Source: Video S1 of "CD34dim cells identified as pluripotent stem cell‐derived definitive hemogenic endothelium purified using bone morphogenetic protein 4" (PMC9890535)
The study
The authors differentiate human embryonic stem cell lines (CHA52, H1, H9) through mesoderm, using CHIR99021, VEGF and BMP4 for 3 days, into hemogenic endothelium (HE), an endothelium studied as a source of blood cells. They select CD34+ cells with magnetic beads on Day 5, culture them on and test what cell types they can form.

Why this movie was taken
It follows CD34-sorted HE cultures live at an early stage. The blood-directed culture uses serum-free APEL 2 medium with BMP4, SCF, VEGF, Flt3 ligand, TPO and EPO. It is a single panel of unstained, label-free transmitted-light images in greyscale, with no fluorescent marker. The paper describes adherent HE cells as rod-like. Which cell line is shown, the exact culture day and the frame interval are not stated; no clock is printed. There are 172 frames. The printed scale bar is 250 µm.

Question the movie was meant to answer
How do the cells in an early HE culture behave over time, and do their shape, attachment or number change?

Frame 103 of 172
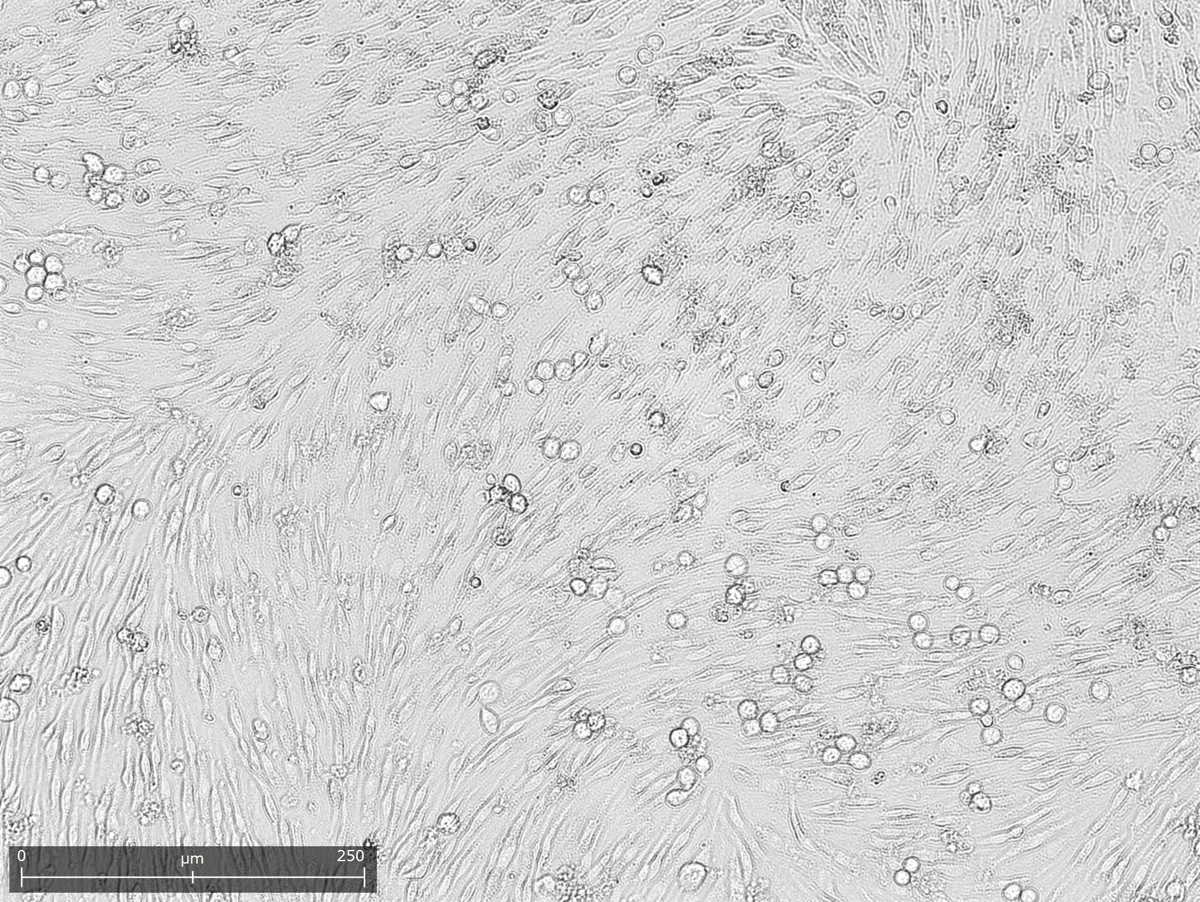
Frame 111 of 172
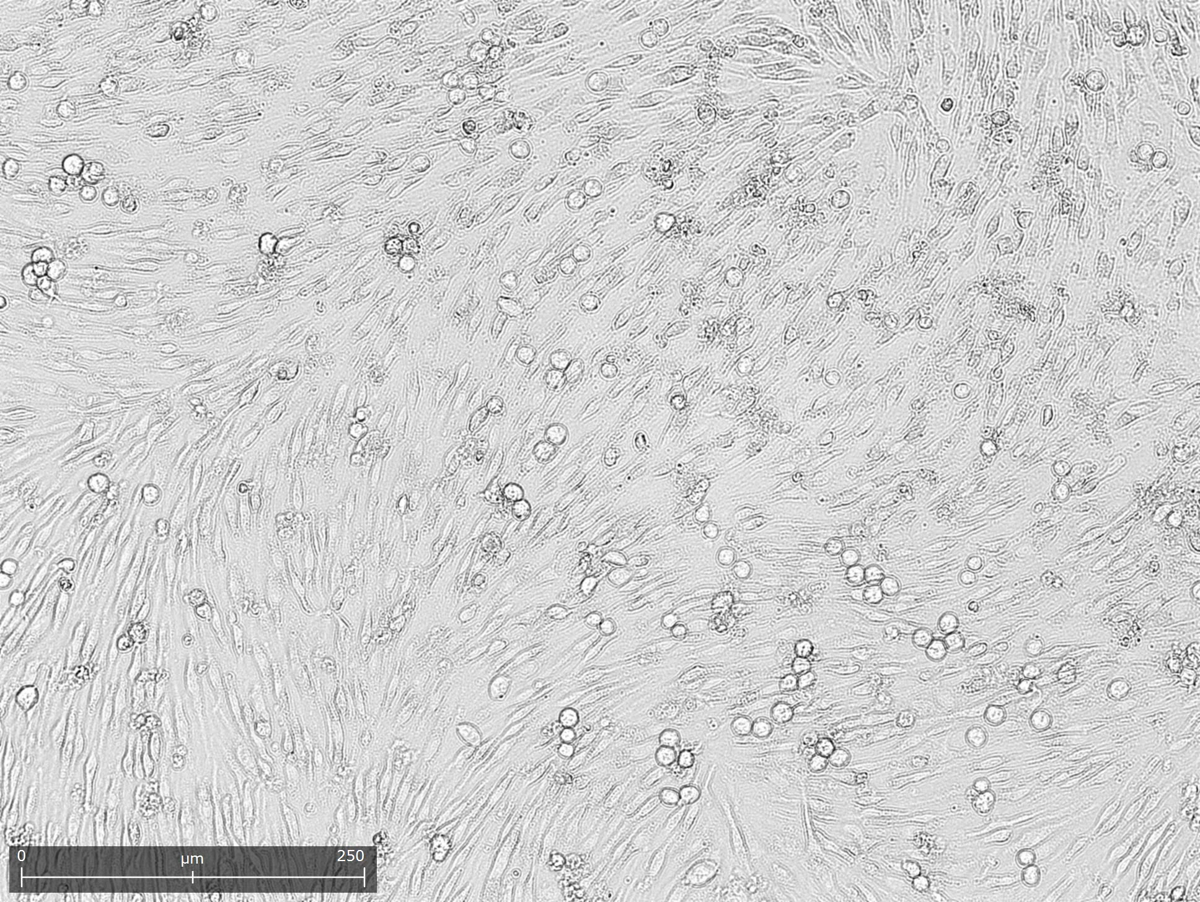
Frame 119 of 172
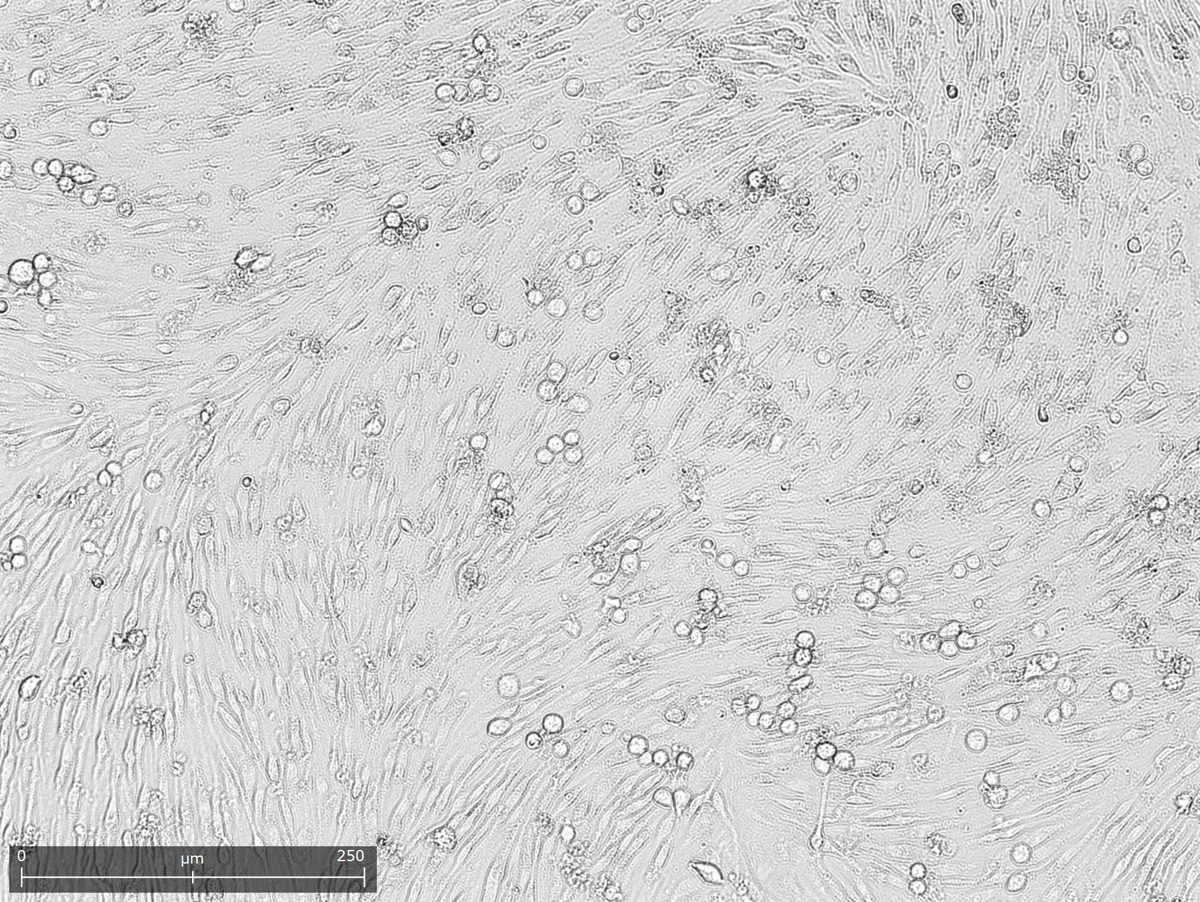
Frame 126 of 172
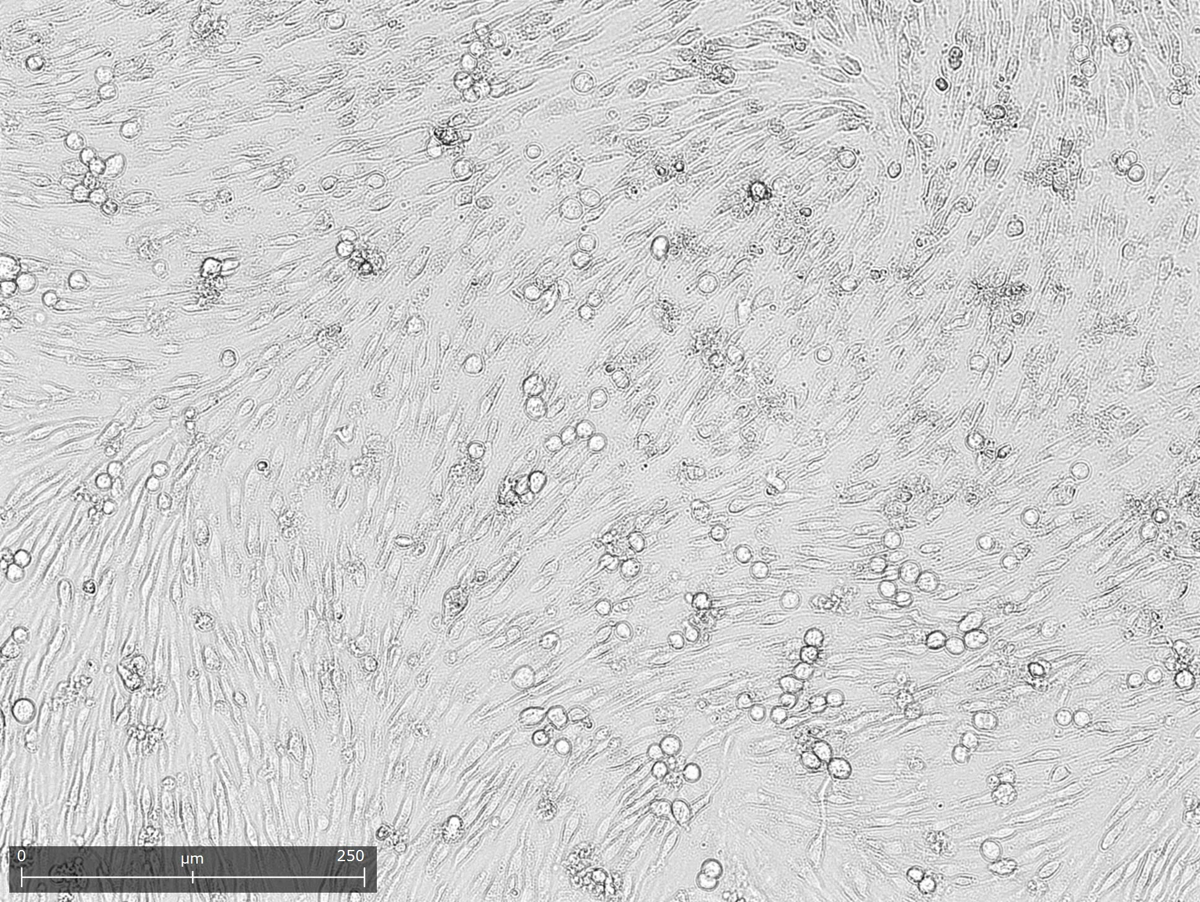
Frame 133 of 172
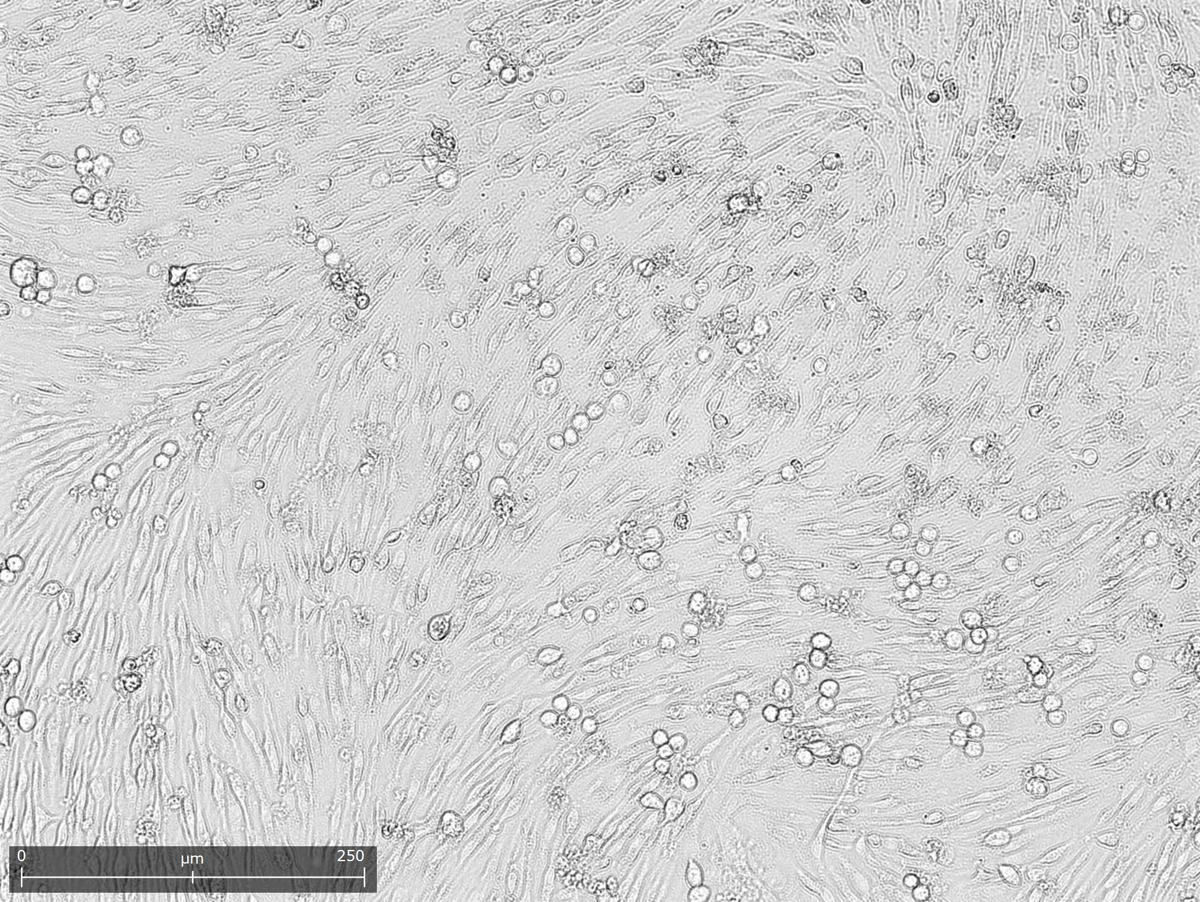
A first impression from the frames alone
Giant round cell seems to split into about three, then a giant of the same size reappears and never divides again. Seen: an outsized sphere (about 21 µm in my notes) blebs. By frame 98 only cells of ordinary size form a rosette in its place. By frame 118 a giant sphere is back in the group, and it persists undivided to frame 172. Three cells of 13-15 µm hold about the volume of one 21 µm sphere. Known: megakaryocytic cells can regress furrows and become polyploid, and TPO is in the medium. Inference: an incomplete multipolar division with re-fusion, so polyploidisation starting early in the culture. Cell-cell fusion, swelling, or a giant hidden under neighbours are alternatives.

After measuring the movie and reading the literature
Giant blood cell splits three ways, partly re-merges
In cultures turning stem-cell-derived vessel lining into blood, two giant floating cells, one in each of two movies, split into three round cells and then some of the sisters appear to merge back into a larger cell; why this happens, and what the cells are, is untested.

What cannot be tested comes first: nothing in these movies is labelled, so nuclei, ploidy, bridges between sisters and lineage are unknown. The claim rests on two cells, one in each of two movies.

In the main movie a giant floating cell can be followed from the first frame. It joins three small round cells around frame 50 and measures 18-20 µm up to frame 95. At frame 96 it blebs, at 97 it is being cleaved, and at 98 three new medium cells stand beside the three small ones. No giant is seen for 16 frames. Between 113 and 114 one appears where a medium cell had been, the number of bodies falls from seven to six by eye, and a 13 µm cell remains beside it. It stays undivided to the end. The observation therefore holds; splicing is excluded, and an unseen arrival from the nearby edge is unlikely but not excluded.

Movie 2 is the stronger case. An isolated 24 µm giant is a clover at frame 125 and three separate cells at 126; at 129 two of the three are one cell, which rounds up while the third stays apart. Earlier the same cell shows a cleft at frame 45 that is gone by 47.

Several measurements speak against a tidy account. Two sisters are too small for the re-merged giant in the main movie, where volume favours three partners and the body count two. In movie 2 the daughters sum to only about 70% of the giant, and the unmerged sister's apparent size drifts by more than 2 µm. Sphere volumes are therefore too noisy to settle the number of partners, and the 94% match in the main movie is weak support.

The sequence is seen; the cause is not. A persisting bridge, sister fusion, polyploidy and megakaryocyte identity are all inferences, and how often ordinary sisters re-merge was not measured. Fifteen of 24 giant tracks in movie 2, viewed in part, gave no clear further case, and movie 3 is no test.

In the passages, Figures 4 and 5 and supplementary legends read, the source paper does not mention the event. The nearest opened paper reports tripolar mitosis followed by cytokinesis failure in MCF10A cells; late furrow regression is known in hepatocytes and megakaryocytes. What is left as new is the setting and the full separation of three sisters before partial re-merging: a new case of a known kind.

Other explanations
Giant hidden or out of focus at f98-113 (about 5% main, excluded in movie 2): the group is seen in every frame without an object of that size. A second giant entering from the left edge between f113 and f114 (about 10% main): no approach is seen and a body is lost then, but that count is by eye, the group is within about 30-45 px of the edge, and another large cell did pass near the edge at f106-109; not strictly excluded. Fusion of unrelated neighbours (about 8% main, 2% movie 2): in movie 2 the partners are followed from the clover three frames earlier. Engulfment (about 5%): no internal vacuole is visible at f114-118, but transmitted light cannot rule it out. Swelling of one cell (about 4%): apparent size does vary by 2 µm or more without fusion (third sister), but swelling does not remove a neighbour. Death blebbing at f96: unlikely, since the resulting cells stay round for 16 frames. Frame splice: excluded.

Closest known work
Nearest: PMC13325660 (opened, passages), MCF10A breast cells: spontaneous tripolar mitosis, about 1-2% of mitoses; about 75% of one progeny class polyploid, attributed to cytokinesis failure during or after tripolar mitosis, confirmed by live imaging. Same: three-way division followed by cytokinesis failure, viable cells. Left as new: a blood-forming culture from hemogenic endothelium, and full rounding of three sisters before re-merging, in two cells, without DNA evidence. PMC11090133 (opened, passages): human hepatocyte organoids regress furrows late; polyploid M phases give two to four daughter nuclei; cites first-round megakaryocyte furrow regression (Geddis 2007, Gao 2012) and no ingression later. PMC9957731 (opened, passages): multipolar endomitosis in polyploid giant cancer cells; nuclear rather than whole-cell re-merging. PMC4751386 (abstract only): osteoclast polyploidisation by incomplete cytokinesis and fusion. From memory, not opened, leads only: Leysi-Derilou 2010 (polyploid megakaryocytes completing cytokinesis), Lordier 2008. The first of these could remove most of the novelty.

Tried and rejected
Main-movie scan every fourth frame for a second giant doing the same: one other long-lived giant at lower left (f1-49) does not divide in the frames seen; a hit near the scale bar (f77-101) shows debris and spindle cells. Movie 2: 24 giant tracks (some are fragments of one cell and some are mis-tracked), of which strips of 15 were viewed over selected frames; no clear further three-way event, but crowding and partial viewing mean no rate can be given and events may be missed. A detector run produced no output and was not used. The first movie 3 montage failed and was redone in a check. Ordinary sister-pair re-merging was not measured. No elapsed time is given because no frame interval was found.

